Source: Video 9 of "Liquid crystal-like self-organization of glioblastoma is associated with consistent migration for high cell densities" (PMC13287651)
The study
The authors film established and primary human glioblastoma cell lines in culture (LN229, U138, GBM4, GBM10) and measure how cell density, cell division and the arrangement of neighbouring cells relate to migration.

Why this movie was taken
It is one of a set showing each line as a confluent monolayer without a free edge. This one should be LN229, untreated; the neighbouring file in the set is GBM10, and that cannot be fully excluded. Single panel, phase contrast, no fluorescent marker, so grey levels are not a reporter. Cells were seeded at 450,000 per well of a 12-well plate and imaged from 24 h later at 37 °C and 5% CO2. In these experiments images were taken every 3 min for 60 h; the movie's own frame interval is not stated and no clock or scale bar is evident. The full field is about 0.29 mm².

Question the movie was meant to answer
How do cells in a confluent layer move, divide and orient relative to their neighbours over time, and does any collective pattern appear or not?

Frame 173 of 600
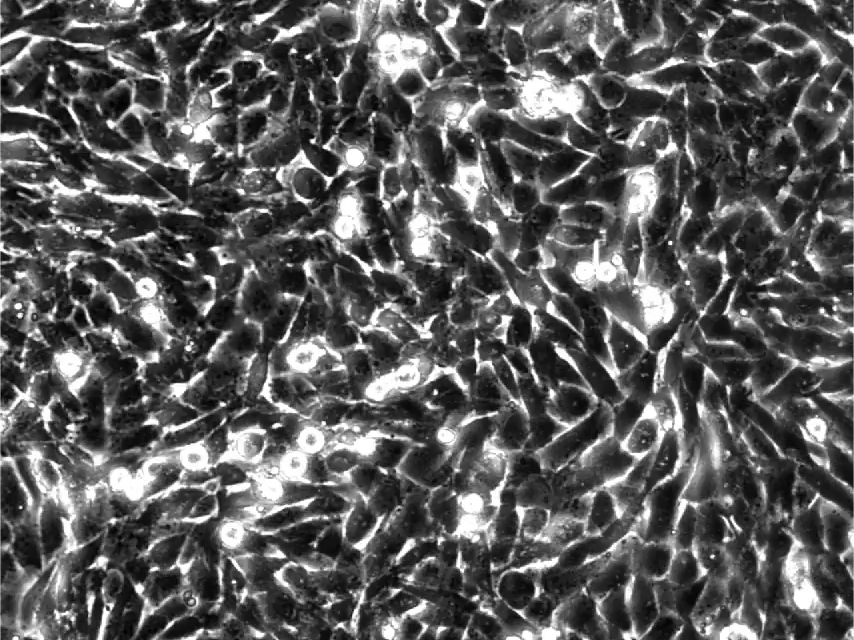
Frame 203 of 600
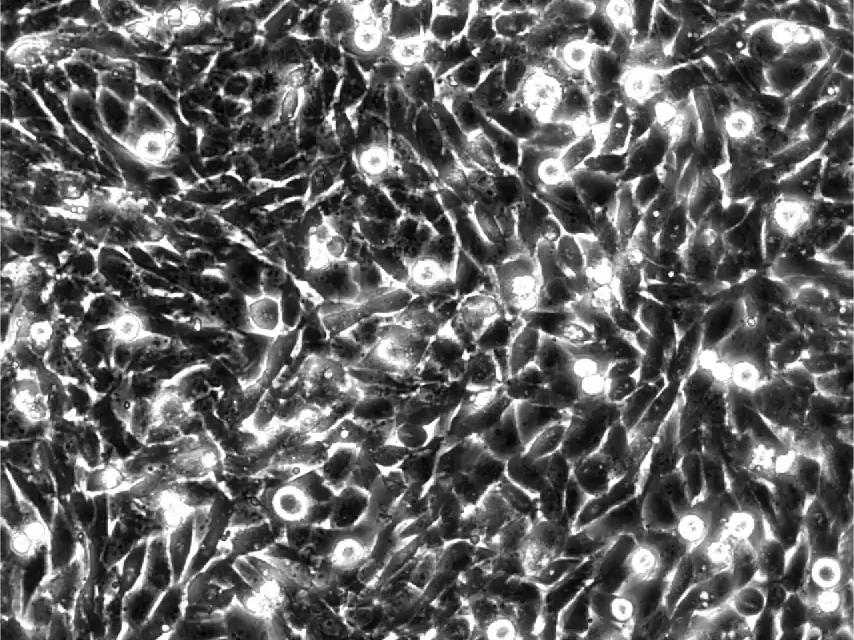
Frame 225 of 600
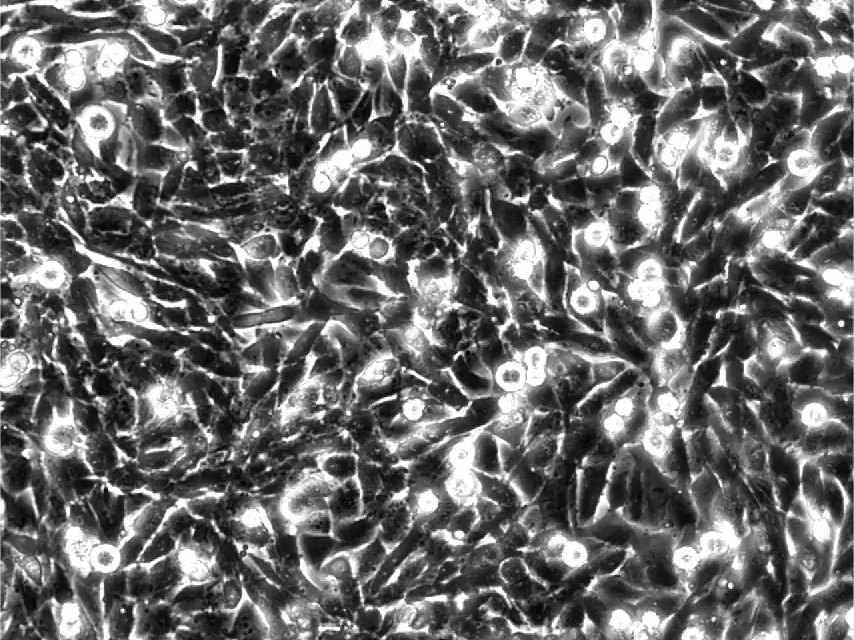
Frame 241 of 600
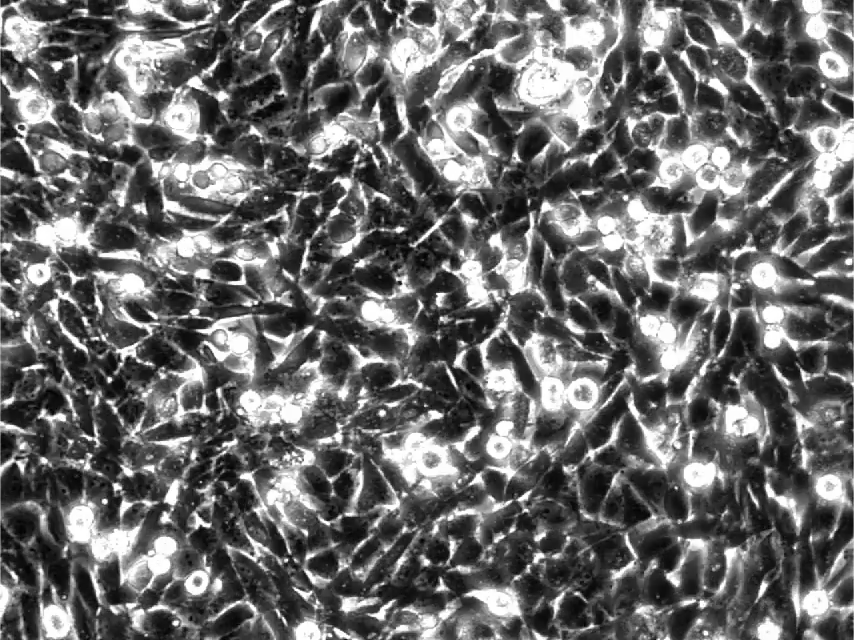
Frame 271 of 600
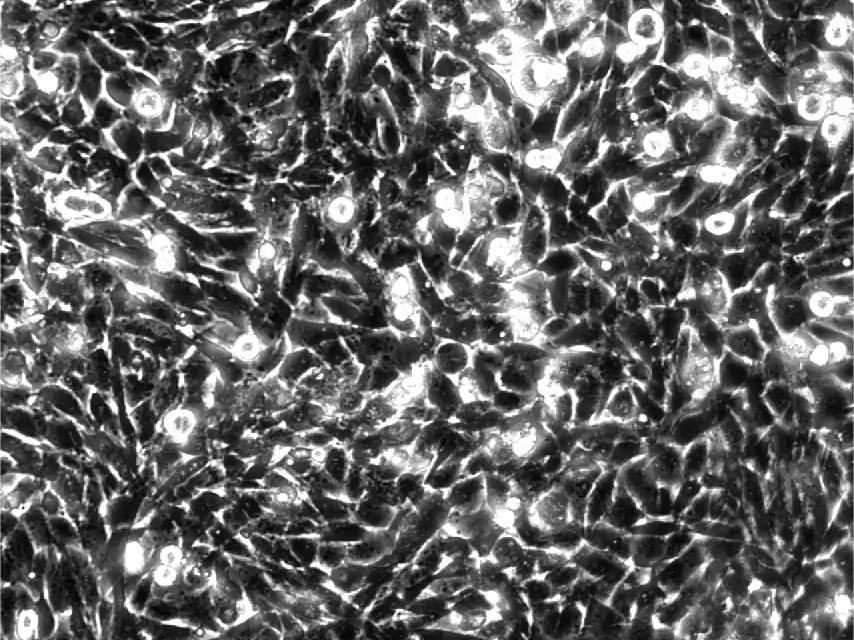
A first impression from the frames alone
Large round cell cleaves into three lobes that merge again. Frames: at 203-206 this cell is clearly wider than nearby round cells. The notes record three lobes at 207, recombination by about 214 and a single broad cell afterwards; a broad pale body lies near this place at 223-225. Established: supernumerary centrosomes or polyploidy favour multipolar spindles, and failed cytokinesis yields multinucleate cells. Inference: the cell entered mitosis already polyploid and left with at least the same DNA content. It would then be a persistent source of giant cells in the layer.

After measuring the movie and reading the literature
Oversized cancer cell splits in three, may recombine
In a crowded glioblastoma culture, one unusually large rounded cell pinches into three lobes and within a few frames looks like one body again, probably a failed three-way division of a kind already well described in other cancer cells.

The decisive tests are missing: with no DNA, spindle or membrane label, neither polyploidy nor a shared cytoplasm can be checked, and following the cell's fate went against a persistent giant. What follows concerns one cell.

Glioblastoma cells round up to divide and normally pinch into two. Here a single flat cell rounds up at frames 199-201 to 35.6 px across, about 26 um, against a median of 24 px for 101 round-cell tracks. Between 206 and 207 it cleaves into three similar lobes, plainly separate at 208. They close up at 209-210 and share one outline by 211-214, with 1.17 times the original projected area. The body flattens without a visible internal boundary to 226.

The simplest account is a tripolar mitosis whose furrows regressed. One precursor excludes overlapping cells; smooth lobes and respreading argue against death. I put the cleavage at 95% but complete recombination at only about 60%. Another cell, D, looked like one body before resolving into three, and E kept at least two; ordinary sister pairs also pack closely. Stacked daughters can therefore imitate a merger.

Counts temper the wider claim. By eye and unblinded, 5 of 9 classifiable large cells made three or more lobes, one of them only probably, and just 1 of those 5, this cell, seems to recombine fully. Ranked by outer diameter, the single largest cell divides in two, and only 1 of 5 scored cells is three-way. At least 1 of 24 typical-size controls also made three or more lobes. A rule linking size to abnormal division is thus not established. The pale body at 223-225 probably includes a neighbour that divides at 239; the remaining cell is ordinary in size by 241-243 and lost near 250.

In the GBM10 movie, 1 of 14 large-cell tracks shows a similar sequence, less clearly because blebbing is common. The LN229 free-edge movie could not be tested and the U138 movie was not scored.

The source paper does not report it in the parts read; Methods only notes that divisions can be incomplete. Figs 2, 3 and 7 and the supplement text show nothing of the kind; Figs 1, 4, 5 and 6 were not opened. The biology is known: lung cancer cells in multipolar mitosis form daughters that fuse during telophase or cytokinesis, and spontaneous tripolar mitosis with failed cytokinesis and polyploidy is documented. Only the setting is new, so interest is low.

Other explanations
1. Three complete daughters that stay stacked and only look fused (about 27%). For: D looks like one body at 236-240, then resolves into three grey bodies by 241; ordinary sister pairs also pack to nearly one outline, e.g. controls 5 and 17. Against: single outline and no visible boundary at 217-226. 2. Partial merging: two lobes fuse and one daughter slips beneath a neighbour (about 10%). For: E looks like this, and the spread body at 241-243 is not giant. Against: no separating lobe seen at 209-221. 3. Blebs of a dying cell (about 2%). Against: three similar smooth rings, then respreading. 4. Overlapping separate cells (under 1%). Against: single precursor at 199-201. 5. Compression or frame artefact (under 1%). Against: smooth frame differences.

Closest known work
Nearest: PMC3071733 (opened). Time-lapse of multipolar mitoses in chrysotile-treated lung cancer cells; three or four daughters form and some fuse in telophase or cytokinesis; 2.37% of control divisions were multipolar. Same: multi-way cleavage then merging. Differs: cell type, fibre treatment, tubulin label, merging of some daughters in the examples read. PMC13325660 (opened): spontaneous tripolar mitosis, about 75% of one class polyploid, attributed to cytokinesis failure during or after it, with live imaging. Same sequence without treatment; differs in cells and DNA read-out. PMC6721694 (opened): cytokinesis failure and fusion followed more often by multipolar division after heat stress. PMC9957731 (opened): multipolar endomitosis in giant cancer cells. PMC8306299 (opened): multipolar spindles in U251 and U87 glioblastoma lines, raised by drug. PMC4891019 (abstract only): cytokinesis regression and multipolar mitosis. Left as new: only the setting, an untreated confluent layer that is probably LN229.

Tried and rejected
Splice or repeat artefact: rejected. Overlapping cells: rejected by the single precursor. Lobe counts from distance-map peaks: unreliable (2 peaks at 207, 3 at 208). Later round cell at 233-239 as this cell dividing again: judged unlikely, taken as a neighbour. Persistent giant cell: not supported. 'The largest cells split abnormally': not upheld by the outer-diameter ranking, where 4 of 5 scored cells divide in two. Normal-size controls: of 24 random tracks about 14 divide in two by eye, one (19) makes three or more lobes and 17 possibly does, the rest are unclear, so three-way cleavage is not confined to giants. First control run failed with a file error. Ring detector on MOESM4 failed, so its silence is not counted. Frame interval not stated; about 6 min would fit 600 frames over 60 h, inference only.

